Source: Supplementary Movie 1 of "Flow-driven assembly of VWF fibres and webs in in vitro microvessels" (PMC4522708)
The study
The authors build microvessels in collagen gel, lined with human umbilical vein endothelial cells, and stimulate the endothelium to secrete von Willebrand factor (VWF). They test how vessel geometry, flow, the VWF-cutting enzyme ADAMTS13 and blood cells affect the secreted VWF.

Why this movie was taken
It is the whole-blood condition with no blocking antibody, for comparison with movies in which ADAMTS13, platelet GPIbα or both are inhibited. A vessel network was stimulated with PMA, then perfused with citrated, reconstituted human blood from normal donors, with normal ADAMTS13 activity. Magenta: platelets, labelled with a fluorescent antibody to CD41a. VWF and endothelium are not labelled in this view. Single panel, fluorescence, showing part of a branching grid network. Such recordings were made at 1-5 frames per second, at wall shear stress of 10-30 dyn per square cm; the interval, duration and scale of this movie are not stated. Flow direction is not stated for this file; a related figure gives top left to bottom right.

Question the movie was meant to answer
How do platelets behave over time in the stimulated vessel network during blood perfusion, and where?

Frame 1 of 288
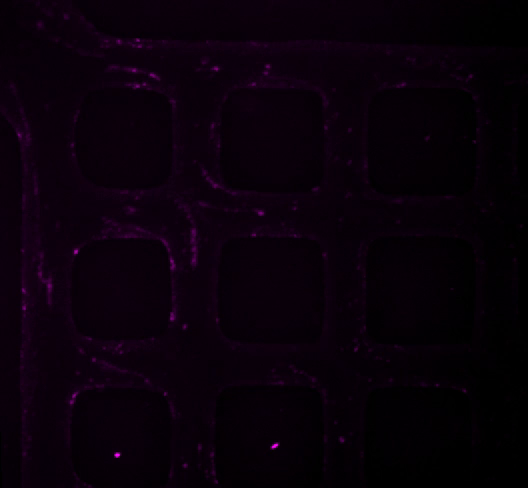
Blood is being pushed through a grid of endothelial tubes in collagen; the dark, rounded squares are gel pillars, and the channels between them are the lumens. PMA makes endothelial cells empty their Weibel-Palade bodies, releasing very long VWF multimers, some of which stay tethered to the cell surface. Work elsewhere shows that flow stretches these into strings, exposing A1 domains that catch platelets through GPIbα, and opening A2 domains to cutting by ADAMTS13. Here both interactions are left intact, so the movie probes the balance between platelet capture and string growth on one side and cleavage and drag on the other. Citrate holds calcium down, which should limit clotting and may weaken integrin-based adhesion and ADAMTS13.

Platelets have already attached, but sparsely. CD41a marks single platelets or small groups dotted along the vessel walls, and beaded rows that curve around pillar corners and run into the side channels, most clearly toward the upper-left inlet region. Platelets lined up this way are probably decorating unlabelled VWF strands pulled along the flow, although platelets along endothelial borders could look similar. No channel looks plugged. One frame cannot show whether these rows are growing, moving or shedding, nor whether they cross the lumen or lie against a wall.

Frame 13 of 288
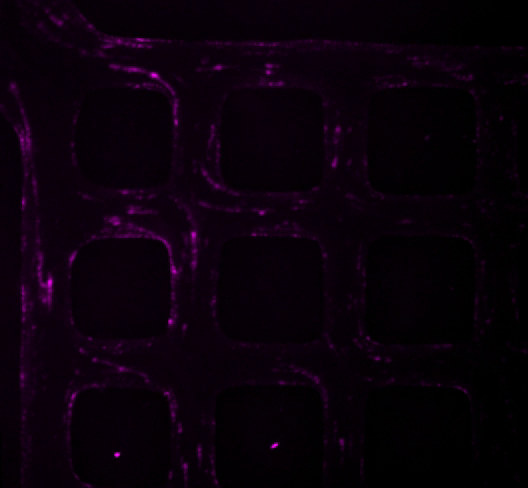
Platelets are now being captured faster than they are lost, mostly on the tracks they already occupied. The beaded rows keep their positions and curves but carry more CD41a and become more continuous, as expected if each row is anchored to the wall and passing platelets fill free sites on it, probably through GPIbα on stretched VWF. Signal from the fixed spots in the gel pillars does not rise similarly, which argues against a simple change in exposure.

The clearest growth is at the pillar nearest the inlet: the row above it soon rounds the corner into the side channel, then thickens and lengthens there. This fits drag from upper-left flow, though platelets could be decorating a strand already present. Platelets also gather along the outermost wall and form short streaks parallel to channels farther in. No major row detaches, so cleavage by ADAMTS13 is not yet visibly offsetting accumulation, and the lumens still look open.

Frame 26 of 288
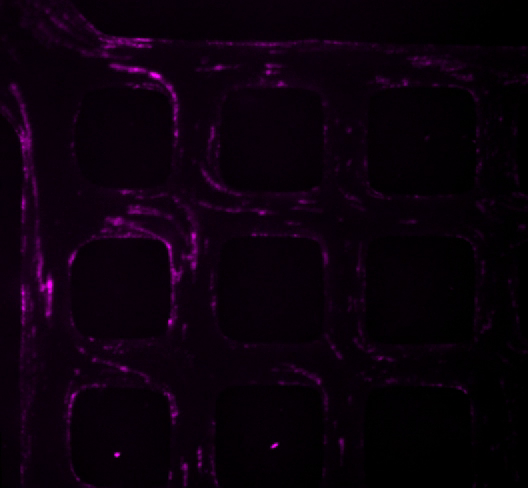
Platelet-covered strands are now lengthening downstream while their upstream ends hold, as expected of VWF bundles tethered at one end and pulled by flow. In the cross-channel below the inlet pillar, a short platelet streak grows away from the inlet and begins to bend toward the side channel, joining a set of near-parallel curved rows. Where they turn the corner, platelet material also appears between two of these rows, so the bundles may be starting to meet. Along the outer side wall, the hooked strand's tail extends further downstream. The strings themselves could be elongating, or platelets could be filling strands already present.

Loss is now visible too: between the second and third pillars nearest the upper wall, a platelet cluster draws out into a line, then disappears within a few frames. Drag, failed adhesion or ADAMTS13 cutting of stretched VWF could each explain this. Most large rows persist, so capture still outpaces loss near the inlet, without visible plugging.

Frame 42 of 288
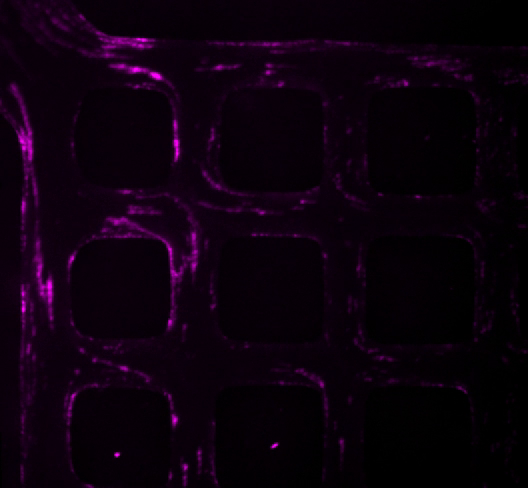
Platelet-laden strands are now being remodelled by drag as well as by capture. Along the inlet pillar, platelet material shifts abruptly: the row thins where it rounds the corner, while its end in the side channel becomes denser and reaches further downstream, then largely holds that new position. CD41a falls upstream as it rises downstream, so attached platelets probably slid along the strand, or a stretch of the VWF bundle lost a tether and was pulled until another anchor caught it. Fresh capture at the tail could add to this. A thin platelet line still spans the corner, so the strand was not visibly severed.

Loss also continues. The streak below this pillar that had begun to bend loses its downstream end early and stays short, so its growth was not sustained; a small streak off the central pillar's downstream corner also disappears. Breakage, ADAMTS13 cutting or platelet detachment would look alike. The outer-wall bundle persists and its tail lengthens slightly, so the largest bundles outlast the small ones.

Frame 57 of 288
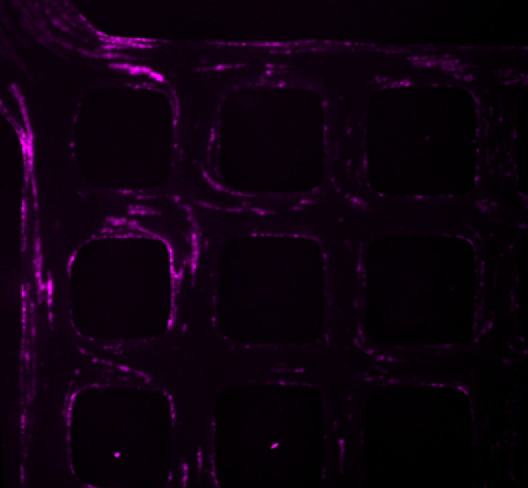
Flow has now shed whole stretches of platelet-laden strand, so removal locally outpaces capture, although the network as a whole still gains CD41a. The dense tail along the inlet pillar's side channel holds for most of the interval, then vanishes between two successive recorded images, leaving only faint wall-bound platelets. Losing the stretch as a unit suggests that the VWF beneath it broke or lost its anchor, rather than platelets detaching singly. In other work, bound platelets raise the tension on VWF and open A2, and ADAMTS13 mostly cuts endothelial strings once, close to the cell surface (PMC7197795). Cutting is therefore plausible, but mechanical failure would look the same. A long row rounding the central lower pillar's corner disappears just as abruptly, one frame earlier.

The bundle upstream of the inlet pillar's corner survives, and its thin tail advances step by step back around the corner, so the site is rebuilding by stretching or fresh capture. On the outer wall, the dense mass where two strands converge gains about a quarter in CD41a, while the hooked strand's thin tail shortens. My suggestion that the largest bundles outlast small ones needs qualifying: heavy loading did not protect the inlet tail, so anchoring probably matters too.

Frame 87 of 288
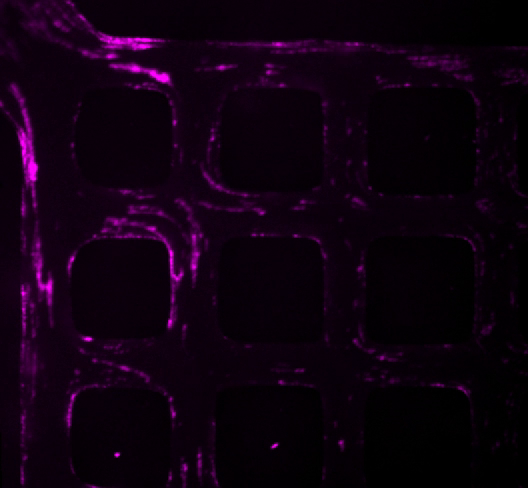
Strands around the inlet pillar are going through repeated growth and loss. The thin tail that was rebuilding round its corner is gone by the next frame, leaving only scattered wall-bound platelets, so that recovery did not last. The upstream bundle holds and its free end becomes denser just short of the corner. Platelets probably slide to, or are caught at, the end of a shortened VWF bundle, which could also be recoiling after a break. ADAMTS13 cutting and mechanical failure remain indistinguishable.

In the cross-channel below, the platelet bridge that had linked the pillar-wall row to the outer curved row parts early, leaving a fork on the pillar side. Growth then resumes: the streak that had stayed short lengthens away from the inlet and bends toward the side channel, and its neighbour fills in, making nested rows. Along the outer side wall, where two strands converge, the dense platelet mass shifts stepwise downstream while its upstream strands stay attached, consistent with drag pulling on a tethered bundle. Farther in, a streak beside the lower central pillar loses most of its length at the end of the interval. Turnover is therefore local, with no visible plugging.

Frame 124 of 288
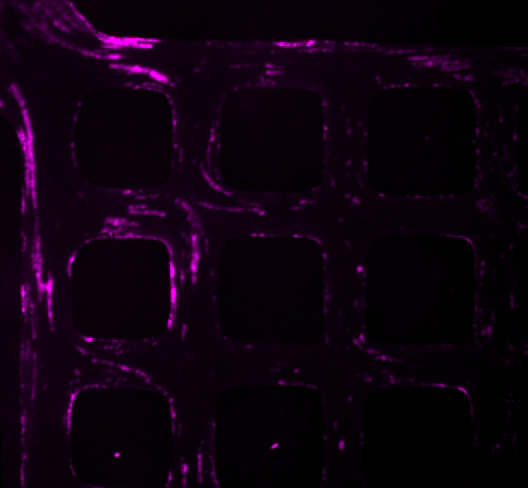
Shedding now dominates the long free-spanning strands, while most of their anchored upstream parts stay and keep catching platelets. On the outer side wall, the dense platelet mass slides further downstream over several frames, then much of it vanishes between two successive images, taking about a third of the local CD41a. Below the junction, parallel strands remain and fill in again, so some of the tethers, presumably VWF, outlived the loss. The outermost of the two strands feeding the junction fares worse: it abruptly loses its platelet span later in the interval, leaving a stub at the junction. The inner feeder holds.

In the cross-channel below the inlet pillar, the regrowth I described does not last: the nested rows lose their curved downstream spans one after another, leaving short upstream stubs. The forked junction with the next pillar's wall persists longer, then disappears late, while wall-bound platelets there remain dense. Spans bending through the lumen probably bear high tension, favouring mechanical failure or ADAMTS13 cutting, but platelet detachment could also hide bare VWF.

Along the upper wall, a long continuous row is replaced early by separated dense stretches that stay, suggesting that platelets or strand segments slid and regrouped. The bundle at the inlet pillar holds, and the lumens remain visibly open.

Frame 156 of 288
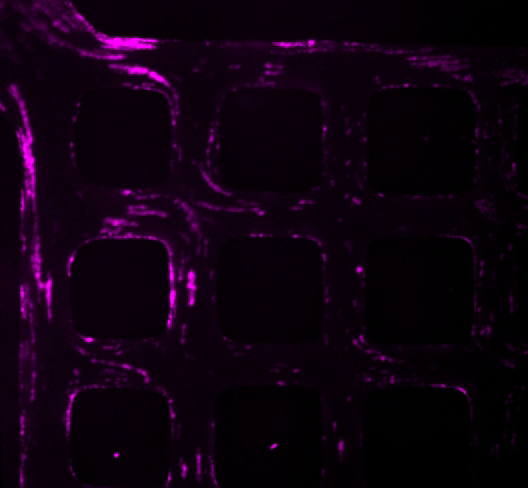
The system has shifted from widespread shedding to slow rebuilding, broken by one sudden slip. In the side channel beside the second pillar below the inlet, a curved strand's dense platelet tail jumps downstream between two successive images, packs into a compact clump and then stays put. CD41a lost from the upstream stretch matches that gained downstream, so the same platelets slid as a unit rather than being shed and replaced. The thinner upstream arc remains, with a gap between. A sudden move followed by arrest suggests that a VWF segment broke or lost a tether, slid and was held by another anchor, perhaps recoiling as tension fell. ADAMTS13 cutting could have started this, but a bare VWF link may still cross the gap.

At the inlet pillar, the surviving bundle again pushes its platelet-covered end round the corner and into the side channel, a further growth attempt from the same upstream anchorage. The nested stubs below it do not regrow, so an anchored remnant does not guarantee quick recovery. The outer-wall strands largely hold, and no channel appears plugged.

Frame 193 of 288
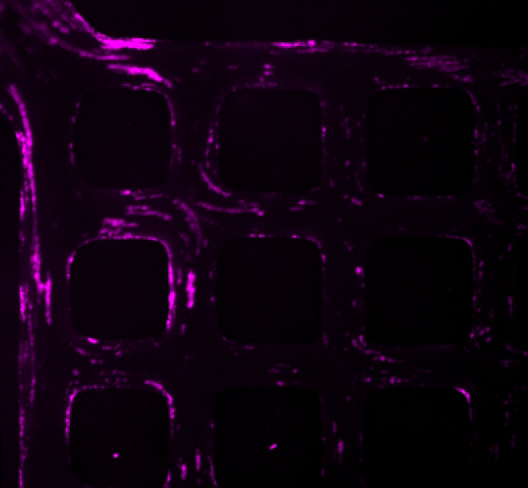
Most of the network is now holding steady, but a few strands are still being released and caught again. In the cross-channel between the second and third pillars below the inlet, the downstream part of a curved strand running free through the lumen jumps onto the third pillar's downstream corner between two successive images and stays there. CD41a lost from the free span is close to that gained at the corner, so the strand probably lost a tether and was swept against the wall as one piece, where a remaining VWF anchor or the endothelium held it. Fresh capture would not be expected to replace the loss so exactly in one step. ADAMTS13 cutting or mechanical failure could have freed it.

At the inlet pillar, the latest extension into the side channel is lost early, a second one grows from the same end, and that too shrinks back to the corner, while the upstream bundle stays dense. On the outer wall, the emptied feeder strand gains platelets again, progressively further downstream, so VWF probably still spanned there or was stretched out anew. At a lower pillar farther in, a row thins upstream as its corner end gets denser, consistent with platelets sliding. The compact clump and outer-wall strands persist, suggesting that wall-supported material lasts longer than free spans. No channel appears plugged.

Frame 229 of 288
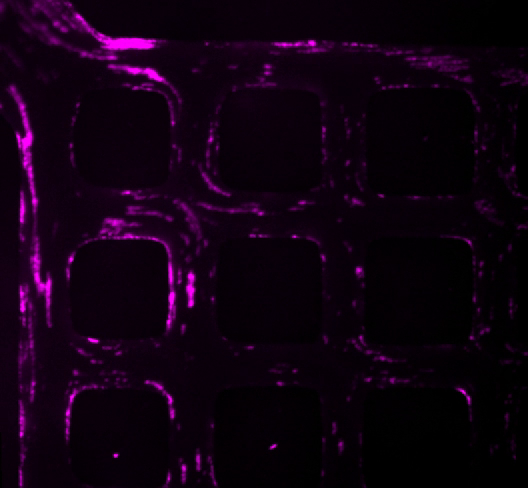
Capture still slightly outpaces loss across the network, and change comes mainly from a few strands. At the inlet pillar, the bundle begins another round of extension: its platelet-covered tip creeps to the corner, then thins out and bends into the side channel at the very end. The dense upstream part stays put, so the same anchorage again feeds a tail, either by VWF stretching or by platelets filling a strand already there.

On the outer side wall, the system is reorganised in stages. The outermost feeder strand loses its platelets again early on. Platelet material just below the junction then contracts gradually into a compact knot at the upstream meeting point. Only afterwards, in the last few frames, does the beaded row alongside the main strand disappear, leaving a single thinner strand, while the row against the wall persists. Because the knot was already forming, the row's loss cannot have caused it by recoil; lateral bundling, or a strand relaxing after its upstream feeder failed, are possible. The row itself was probably released when VWF parted, by force or ADAMTS13, or its platelets let go. This tempers my view that wall-side strands are stable. The compact clump and the nested rows barely change.

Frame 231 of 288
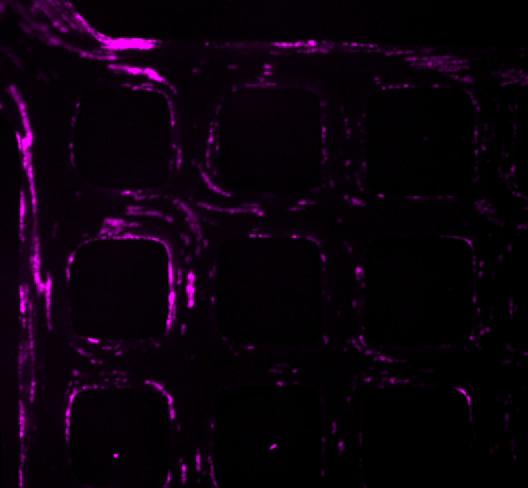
The inlet pillar's newest tail has already been shed, ending this round of extension. Its thin, platelet-covered tip, which had just bent into the side channel, is cut back to the corner, while the dense upstream bundle does not move. The weak point again lies just past the anchorage, where the strand turns off the wall into the side channel, and the anchorage itself survives.

At the same step, a short platelet streak lengthens and gains CD41a further down this pillar's side wall, by about as much as the tail loses. The freed piece was therefore probably swept there and caught on wall-bound VWF, although fresh platelet capture is not excluded. Losing and catching a whole piece fits a VWF strand parting, by force or by ADAMTS13, better than platelets leaving one by one, but recoil of the tip could contribute. The diffuse background drops abruptly at this step, so the recording may have been paused and the speed of the loss is uncertain.

On the outer wall, the knot and single strand keep their new arrangement, so that change has outlasted the step. The nested rows below the inlet pillar also hold.

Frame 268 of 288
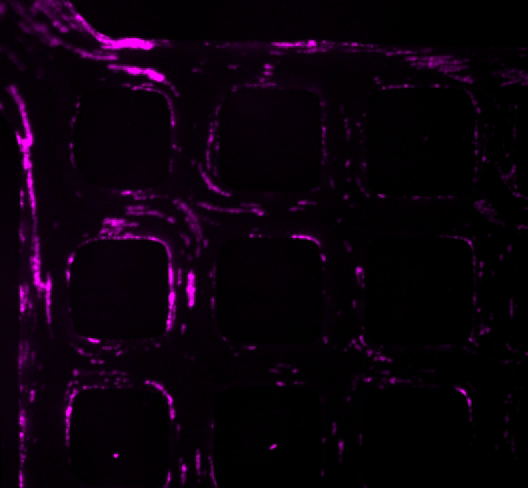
Most of the network keeps its slow balance, with losses confined to a few weakly held pieces. The streak that had lengthened along the inlet pillar's side wall is drawn out into a faint line further downstream almost at once, and is then gone. Its attachment was brief, and its exit along the channel fits a fragment pulled off by flow. The upstream bundle survives again and its end gets denser just short of the corner, but no sustained new tail forms in the side channel.

On the outer side wall, the knot and the strand below it hold. Downstream of the hooked strand, however, a long beaded strand loses its upper platelets, shortens and then disappears between two successive images, the largest loss of this interval. Soon afterwards the beaded row between the knot's strand and the wall also largely goes within two or three frames, leaving scattered platelets. Even wall-side material can therefore be shed, by VWF parting (through force or ADAMTS13) or by platelets letting go.

At the central pillar, platelets gather into a continuous arc at the downstream corner while the row upstream thins, consistent with sliding along VWF, though fresh capture could contribute. The nested rows and compact clump persist, with no visible plugging.

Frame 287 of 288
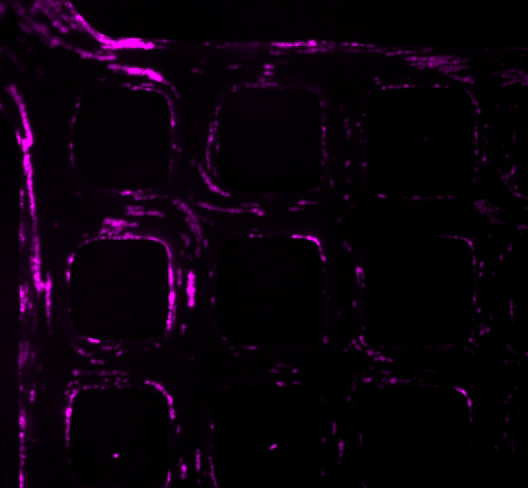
The network ends the movie in its slow balance, with capture and loss nearly matched and only small rearrangements along anchored strands. On the outer side wall, the knot holds, but the strand just below it thins to a narrow gap while its next stretch gains CD41a, and that dense stretch lengthens downstream over several frames. Platelets are probably sliding along VWF under drag, with fresh capture possibly adding to it. Because the strand below stays in place, a bare VWF link may still cross the gap, or the strand may have wall anchors of its own.

At the central pillar, the corner arc reaches a little further along the side wall. At the third upper pillar's near lower corner, a short curved strand slips progressively round the corner and is gone by the last frames. The inlet bundle keeps a thin tail bending at its corner, and the nested rows and compact clump barely change.

With ADAMTS13 and GPIbα both working, platelet strands here have therefore remained dynamic and patchy, densest near the inlet, without visibly plugging a vessel. In the companion movie with ADAMTS13 blocked, deposits instead fill the inlet channels, which supports ADAMTS13 as a limit on growth without assigning any single loss to it.

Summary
Stimulated endothelium releases VWF, and platelets (CD41a) attach in rows that probably trace unlabelled VWF strands held at the wall and stretched by flow. At frame 1 these rows were sparse. By frame 42, bound CD41a had risen more than fourfold: the rows had filled in and several had grown tails around pillar corners. Drag and release then became prominent and net gain slowed. The inlet pillar's dense tail vanished at frame 50, the outer wall lost a large platelet mass at frame 97, and curved strands in the cross-channel below the inlet pillar shortened by frame 124, mostly leaving their upstream parts attached. One strand's tail slipped at frame 145 and packed into a clump that lasted to the end; another strand swung onto a pillar corner at frame 161. Bound CD41a crept up until about frame 229, then stayed nearly level, with local events such as another inlet tail loss at frame 231 and the loss of a long outer-wall strand at frame 260. ADAMTS13 cutting, mechanical failure and platelet detachment could each explain the losses. Frame intervals are unstated, many frames repeat the previous image, and a background step at frame 231 may mark a pause, so rates are unknown.

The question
Platelets bind first along vessel walls and curved rows at corners and junctions, most densely near the upper-left inlet. They accumulate fastest early (frames 1-42), then strands lengthen, slide, shed and partly regrow, while many anchored parts persist to frame 287. Farther from the inlet, deposits stay smaller and patchier. No channel visibly plugs, and platelets cover only about 8% of the field at the end. The movie therefore answers where and when platelets collect clearly within this field. It answers why only partly, because VWF is unlabelled and depth is unresolved. The companion movies help: with ADAMTS13 blocked, about a quarter of the field is covered and the inlet channels fill; with GPIbα blocked, very few platelets attach, whether or not ADAMTS13 is also blocked. This fits GPIbα-dependent capture limited by ADAMTS13, although each condition is one movie of a different vessel. An unstimulated control would test the need for secreted VWF.

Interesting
1. The inlet pillar's bundle repeatedly extended and lost tails near the same corner (losses at frames 50, 58, about 157-162, about 190 and 231). A durable anchor may feed a high-tension weak point; in a HUVEC flow assay ADAMTS13 mostly cut strings once, close to the cell surface (PMC7197795). I am confident of the repetition, less so of the cause. Label VWF, vary shear and inhibit ADAMTS13.

2. The slipped clump beside the second pillar stayed put from frame 145 to 287 and gained more CD41a. Slack or compacted VWF may resist cutting, or the platelets may have formed firmer bonds. The persistence is clear; the mechanism is a guess. Image VWF with an integrin-activation marker, and block αIIbβ3.

3. Whole platelet-laden stretches slid in one step at frames 37, 145 and 161, with CD41a lost upstream nearly equal to that gained downstream. Strands therefore seem to be caught again after losing a tether, so loss at one site need not mean removal from the vessel. I am confident of the sliding, not of what freed them. Image labelled VWF at higher frame rate, with and without active ADAMTS13.

